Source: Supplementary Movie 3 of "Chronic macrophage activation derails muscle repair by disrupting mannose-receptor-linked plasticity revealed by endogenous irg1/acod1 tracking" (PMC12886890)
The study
The authors amputate the tail of living zebrafish embryos at 2 days post-fertilization, cutting through skeletal muscle, and follow immune cells during the response. They compare controls with nlrc3l mutants, whose macrophages are activated even without injury.

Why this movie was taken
It is the control, an nlrc3l heterozygote (+/–), filmed from 24 h post-amputation (hpa). Green is irg1-KI:GFP, a GFP knock-in at the macrophage activation gene irg1, used here to show macrophages; brighter green means more irg1 expression. Red is lyz:mCherry, marking neutrophils. Single panel: a 3D view of a confocal z-stack (40x objective), one stack every 2 min for 1 h; the printed clock runs 0:00:00 to 1:00:00. Scale bar 50 µm. Numbers 1, 2 and 3, with pink, orange and white arrows, are the authors' marks for macrophages they sorted into three groups; dotted lines go with group 3. The text does not define the solid curved line at left.

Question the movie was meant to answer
How do macrophages and neutrophils in the injured tail of a control animal move and change shape over this hour, and do macrophages differ from one another?

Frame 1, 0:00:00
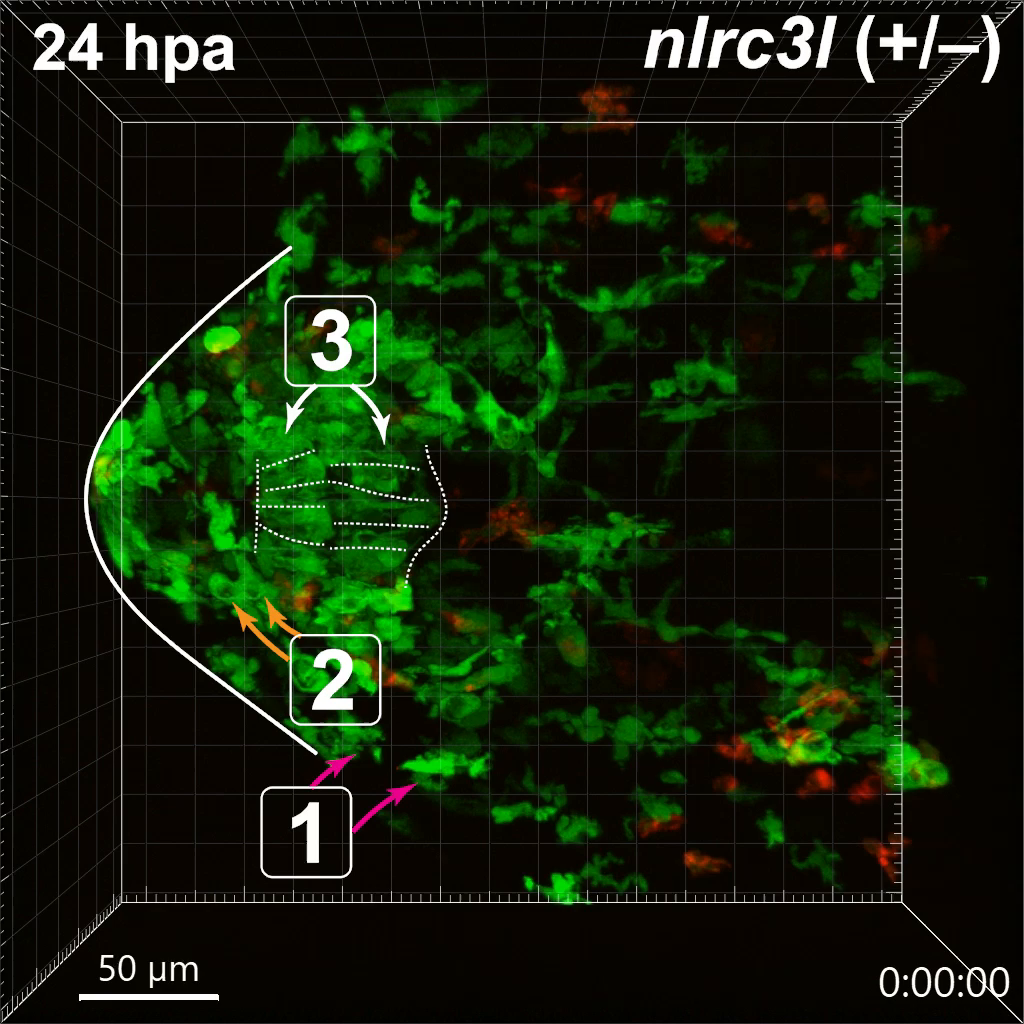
Cutting through the tail kills muscle fibres, and the debris and damage signals draw in innate immune cells. Neutrophils usually arrive first and then leave or die, while macrophages stay to engulf debris and support regrowth. Activated macrophages switch on irg1, whose enzyme makes the immune-regulating metabolite itaconate, so the GFP knock-in reports which macrophages have switched on this gene. The nlrc3l heterozygote serves as the control, showing what injury-driven activation looks like without the mutants' spontaneous activation. The hour ahead tests whether these macrophages all behave alike.

At 24 hpa, macrophages already dominate the stump: irg1-positive cells are crowded behind the curved line, which probably traces the wound edge, and thin out toward the trunk. Their shapes already differ. Group 1 cells are separate and irregular, as expected of migrating cells. Group 2 cells are rounded, some with dim centres that could be vacuoles holding engulfed material. Group 3 cells are packed broadside in parallel rows, perhaps moulded by damaged muscle fibres, though muscle is unlabelled. Farther from the wound, many macrophages are elongated or branched. lyz-positive neutrophils are fewer and scattered, with one cluster among macrophages well away from the cut, consistent with a late neutrophil response.

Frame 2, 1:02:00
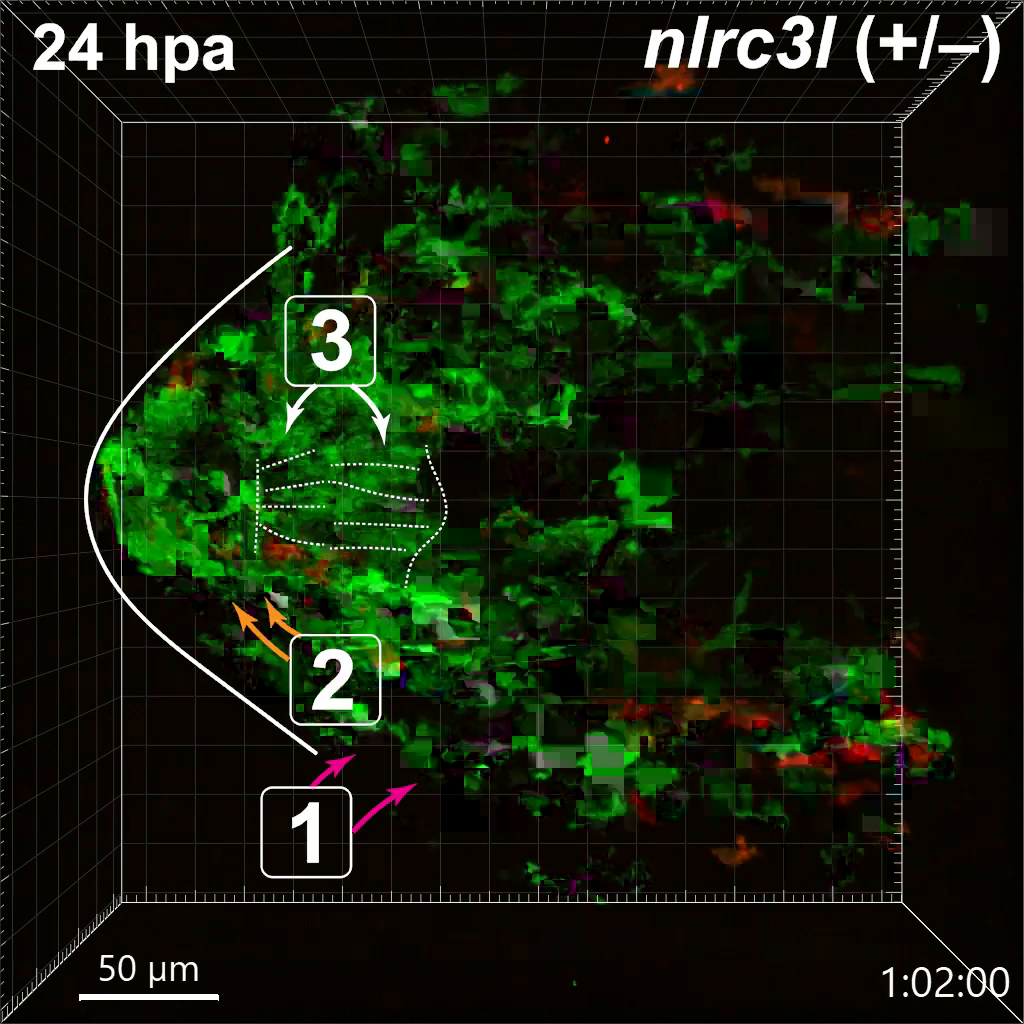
Over the hour the stump stays filled with irg1-positive macrophages while individual cells change places, so the accumulation looks like a stable population with mobile members. Group 1 supports the earlier guess of migration: the separate cells beside its arrows have left those spots. The rounded group 2 cells are also no longer distinct at their arrow tips, through movement, reshaping or both. By contrast, irg1-positive cells still fill the group 3 rows, as expected if these macrophages are held in place, probably by adhesion to damaged fibres or by engulfing them.

Neutrophils have redistributed too: the one just trunkward of group 3 is gone from its place, while others remain in the stump and in the distant cluster. With an hour between views, paths and direction toward or away from the wound cannot be assigned. Blocky image corruption makes fine shapes, vacuoles and irg1 brightness unreliable here.

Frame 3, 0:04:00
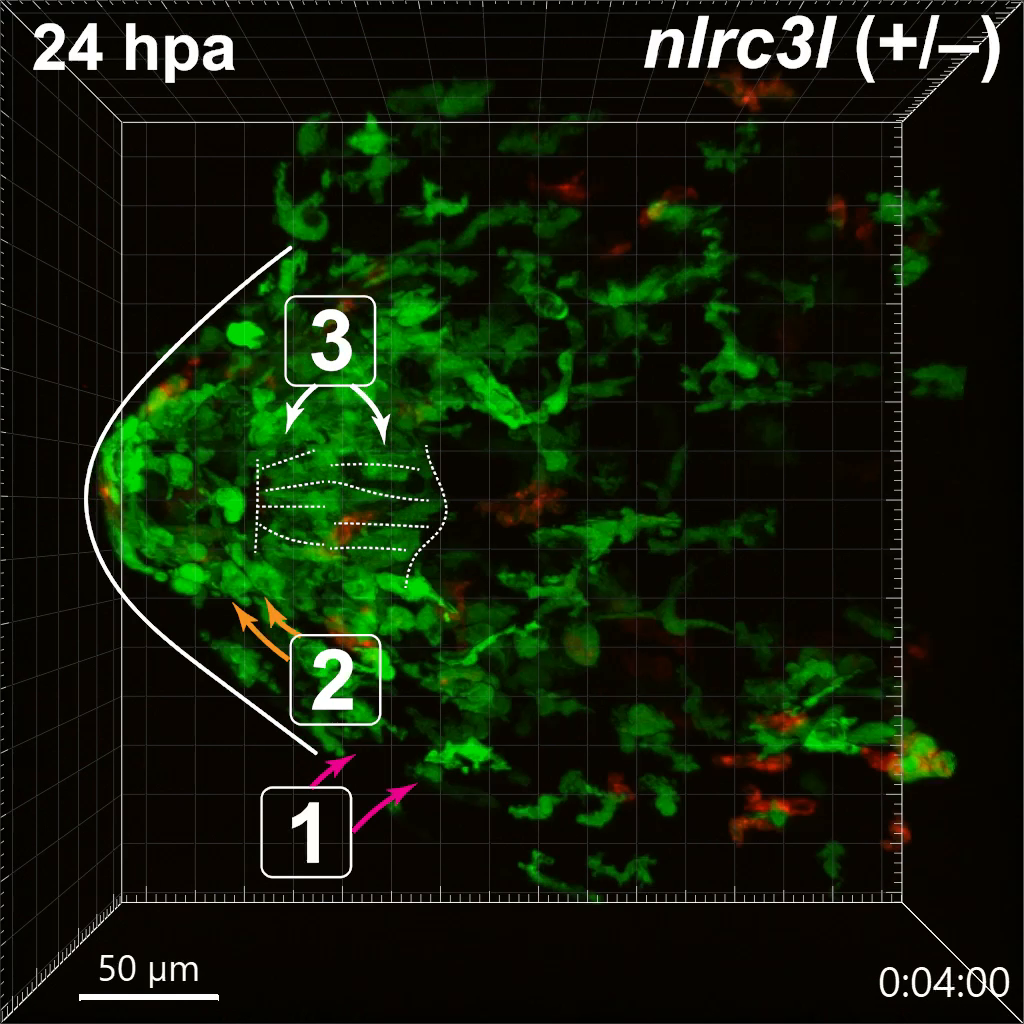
The clock has returned to 0:04:00, so this is the early response again and cells have not reverted to an earlier state. Four minutes in, the stump macrophages keep the three forms described at the start. Rounded irg1-positive cells still line the stump margin at group 2, a ruffled, separate cell lies near group 1, and broad group 3 cells fill their rows. A lyz-positive neutrophil lies among those rows and another just trunkward, so the area remains accessible to neutrophils, at least in projection.

Farther trunkward, macrophages extend long, thin processes, probably while crawling through or surveying tissue. A few rounded bodies carry both irg1 and lyz signals; engulfed neutrophil material is possible, but so are overlap in depth and lyz expression in macrophages.

The group 1 cell is already a different shape from the one at the start, broader and more ruffled, so separate macrophages reshape their protrusions within minutes while the rows look unchanged.

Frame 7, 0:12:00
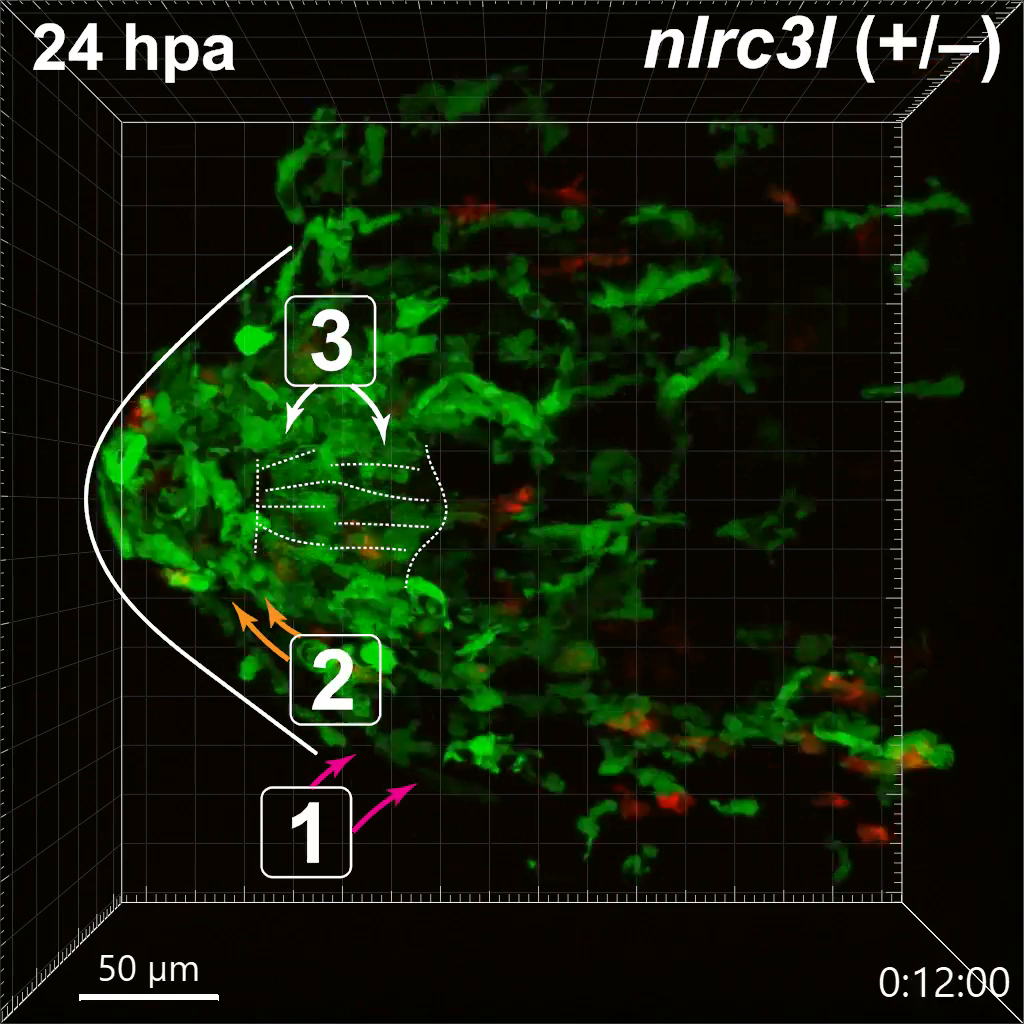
The macrophages are separating by behaviour. Group 3 cells keep filling the same rows with little change, supporting the idea of firm attachment, perhaps to damaged muscle. Group 1's ruffled cell remolds its protrusions but shifts only several micrometres, so it is active without travelling far. Just trunkward of group 3, macrophage signal opens from a slanted strand into a broad arch, either one cell extending an arm or a neighbour joining it. Group 2 outlines grow less distinct, but image smoothing prevents calling this flattening.

Neutrophils are faster: in the distant cluster, lyz signal advances stepwise toward the stump, about 35 µm in eight minutes if it is one cell. The neutrophil trunkward of group 3 instead contracts from a spread to a compact form, staying nearby. Another lyz signal appears to slide along the stump margin toward group 2, then overlaps a bright irg1-positive body. Contact or engulfment could explain this, as could overlap in depth.

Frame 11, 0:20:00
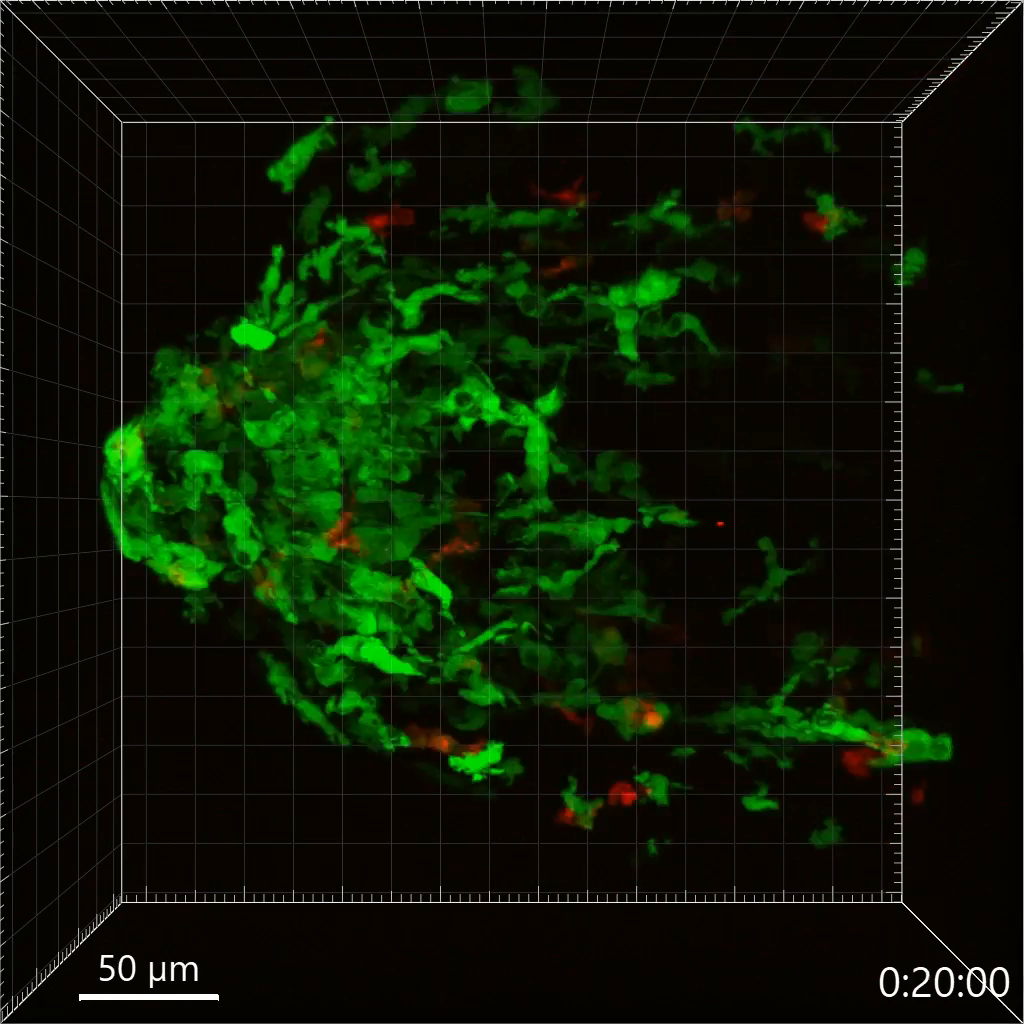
Neutrophils move in bursts and then pause, while stump macrophages mostly reshape in place. The lyz-positive cell just trunkward of group 3 stretches toward the wound, covers about 30 µm in four minutes, then stops at the edge of the rows. Another on the far flank from group 1 advances about 30 µm toward the stump and slows. Both could be following wound or macrophage signals, then pausing on contact or at dense tissue. A neutrophil also comes to lie beside group 1's ruffled macrophage, which barely travels. In the open mid-trunk, by contrast, a thin branched macrophage shifts its whole body by roughly 13 µm, as expected of a cell surveying tissue.

Broad macrophages still occupy the group 3 rows, supporting stable attachment. From the macrophage arch trunkward of them, an arm reaches roughly 25 µm across the tail axis. It could be an actin-driven protrusion or a separate cell crawling out of the arch, since the members overlap. A dim, vacuole-like hole is visible in the arch by 0:16. Near group 2, one rounded macrophage becomes long and tapered, so roundness may be a temporary state rather than a fixed cell type, at least for this cell.

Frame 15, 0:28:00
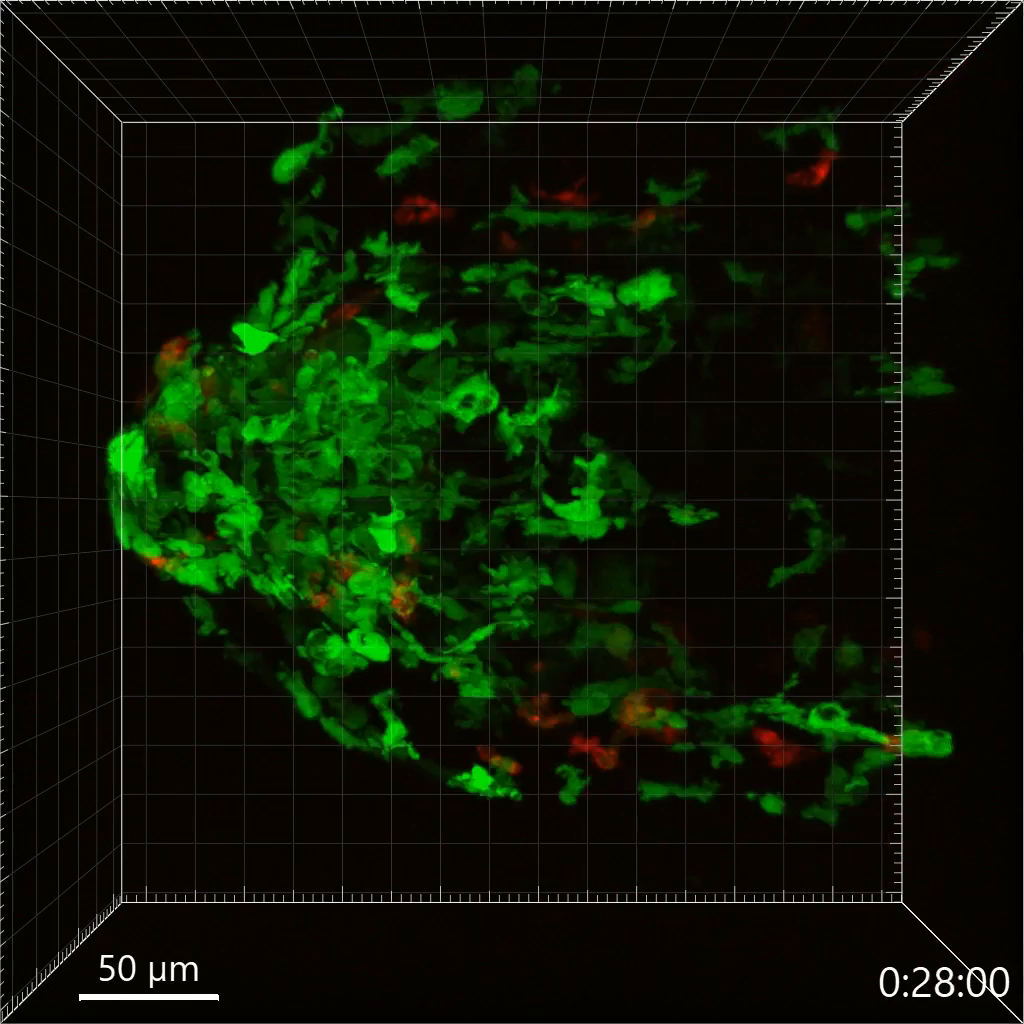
Macrophages prove more mobile than the arched shape suggested. The arch comes apart into a nearly stationary macrophage with a dim, vacuole-like hole, a small piece beside it, and a third macrophage that leaves a thin tail, crosses the tail axis by roughly 25–30 µm and settles in a crescent. The hole has lasted at least eight minutes, consistent with a large phagosome or fluid-filled vacuole.

In the stump, bright tapered macrophages near the margin on the group 2 side round up within about four minutes, again indicating that roundness is reversible. Group 3 rows remain largely filled.

A lyz-positive neutrophil appears to touch a bright macrophage beside those rows, then slide past it, so contact need not end in engulfment. The lyz signal that slid along the margin to group 2 is different: it has now stayed on or in the same bright macrophages for about 18 minutes while changing shape, so prolonged contact or uptake remains possible. A separate lyz signal emerges at the stump tip and moves along the opposite margin. Some neutrophils approach the wound while others drift trunkward or sideways, suggesting patrolling rather than uniform recruitment.

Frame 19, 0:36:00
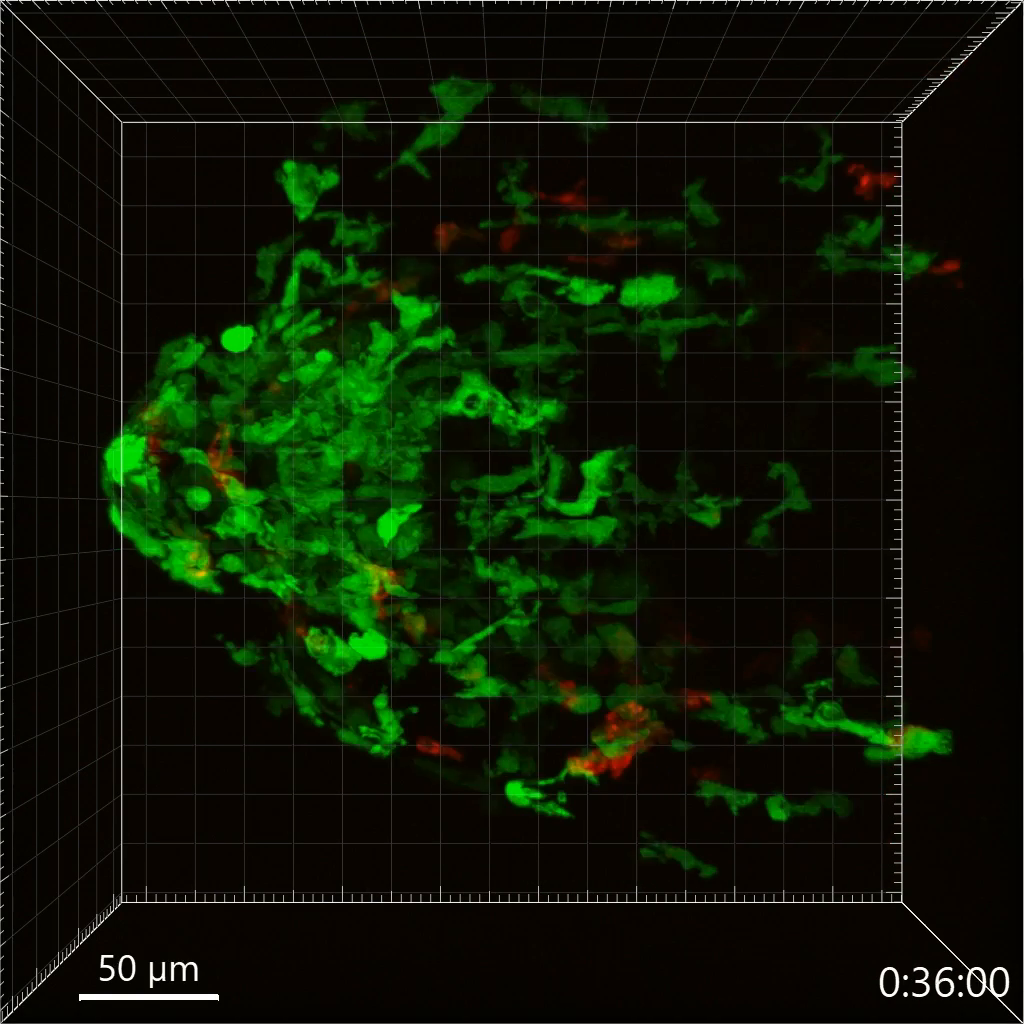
Neutrophils are gathering at a local focus away from the wound. In the distant flank cluster, separate lyz-positive cells stretch along the tail axis, then by 0:34 pack around an irg1-positive body and stay there. A cell from the trunkward side would have covered roughly 50 µm. This resembles neutrophil swarming, which at zebrafish wounds is driven by leukotriene B4 from neutrophils that touch dead tissue (PMC7372224), but the trigger here is unseen and depth overlap could exaggerate contact. Not all join: one nearer the stump jumps about 20 µm, then pauses for six minutes. Another probably leaves the stump margin after 0:32 and enters its interior.

Macrophages now divide into travellers and residents. The bright, separate macrophage from group 1 starts crawling trunkward along its flank, about 17 µm in eight minutes, and a thin mid-trunk macrophage moves about as far. In place, the crescent macrophage opens into a hook, while its neighbour's vacuole-like hole has now persisted at least sixteen minutes. On the opposite stump flank, an angular, very bright macrophage becomes a smooth sphere by 0:32 and stays round, perhaps retracting its protrusions, so rounding can last several minutes. Group 3 rows remain filled.

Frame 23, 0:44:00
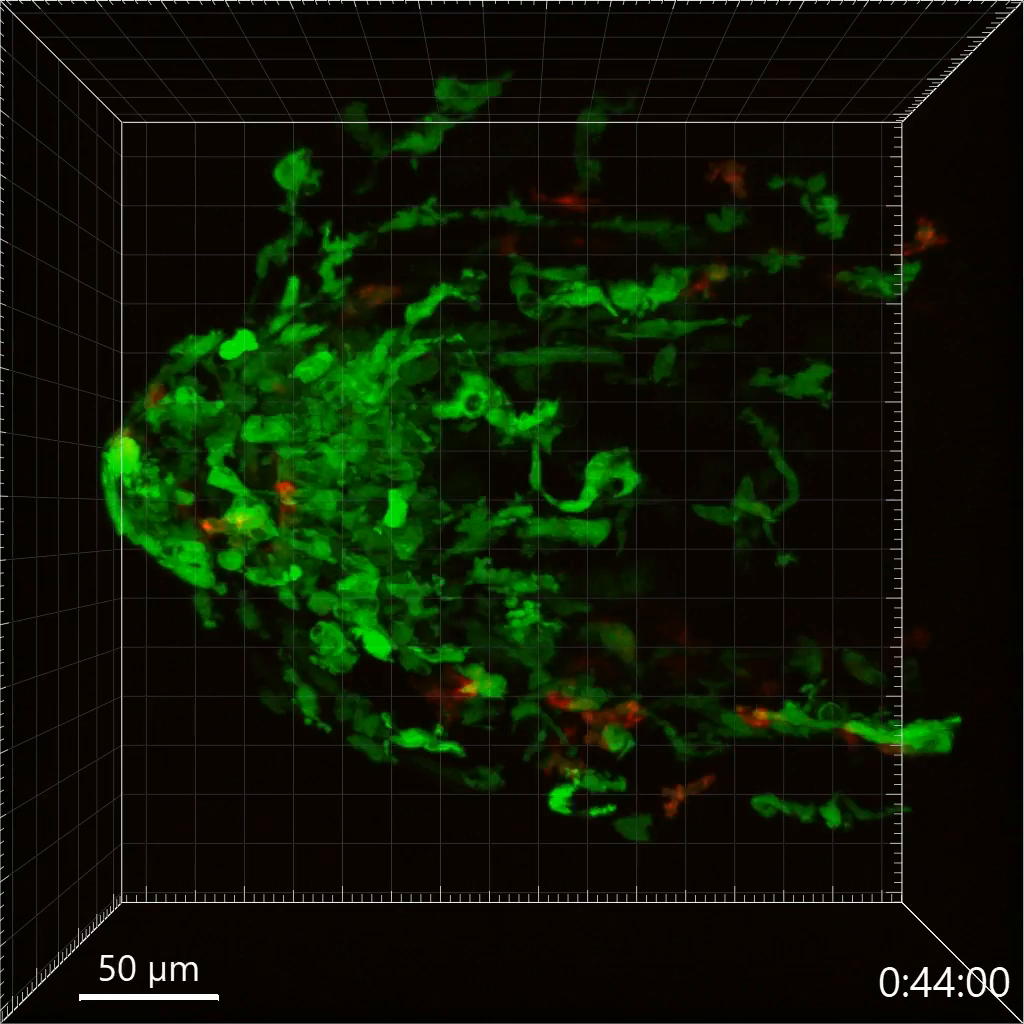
The neutrophil swarm loosens, so its tightest packing was brief. The lyz-positive cells around the flank macrophage spread out between 0:38 and 0:40; one later lies farther out on the flank, but others stay beside the irg1-positive body, which remains. The attracting signal may have faded, or some neutrophils may have stopped responding; neither is visible here.

Neutrophils also travel both ways. In the stump, one apparently moves about 25 µm wound-ward in two minutes, then gathers with others beside a bright macrophage. The lyz signal that had lain on or in the margin macrophages near group 2 since 0:10 stretches away at 0:38 and is gone from them by 0:40, which favours long contact over digestion. Along the group 1 flank, another neutrophil stretches trunkward after 0:40 and stops against a rounded macrophage, either the start of reverse migration or a detour. That macrophage had probably just retracted a long straight process, by 0:42.

The group 1 macrophage keeps crawling trunkward, another 15 µm. The bright spherical macrophage becomes lobed, showing that rounding reverses. The hook macrophage draws out a long thin tail while its body curls, and its neighbour's hole has now lasted at least 24 minutes. Group 3 rows stay filled.

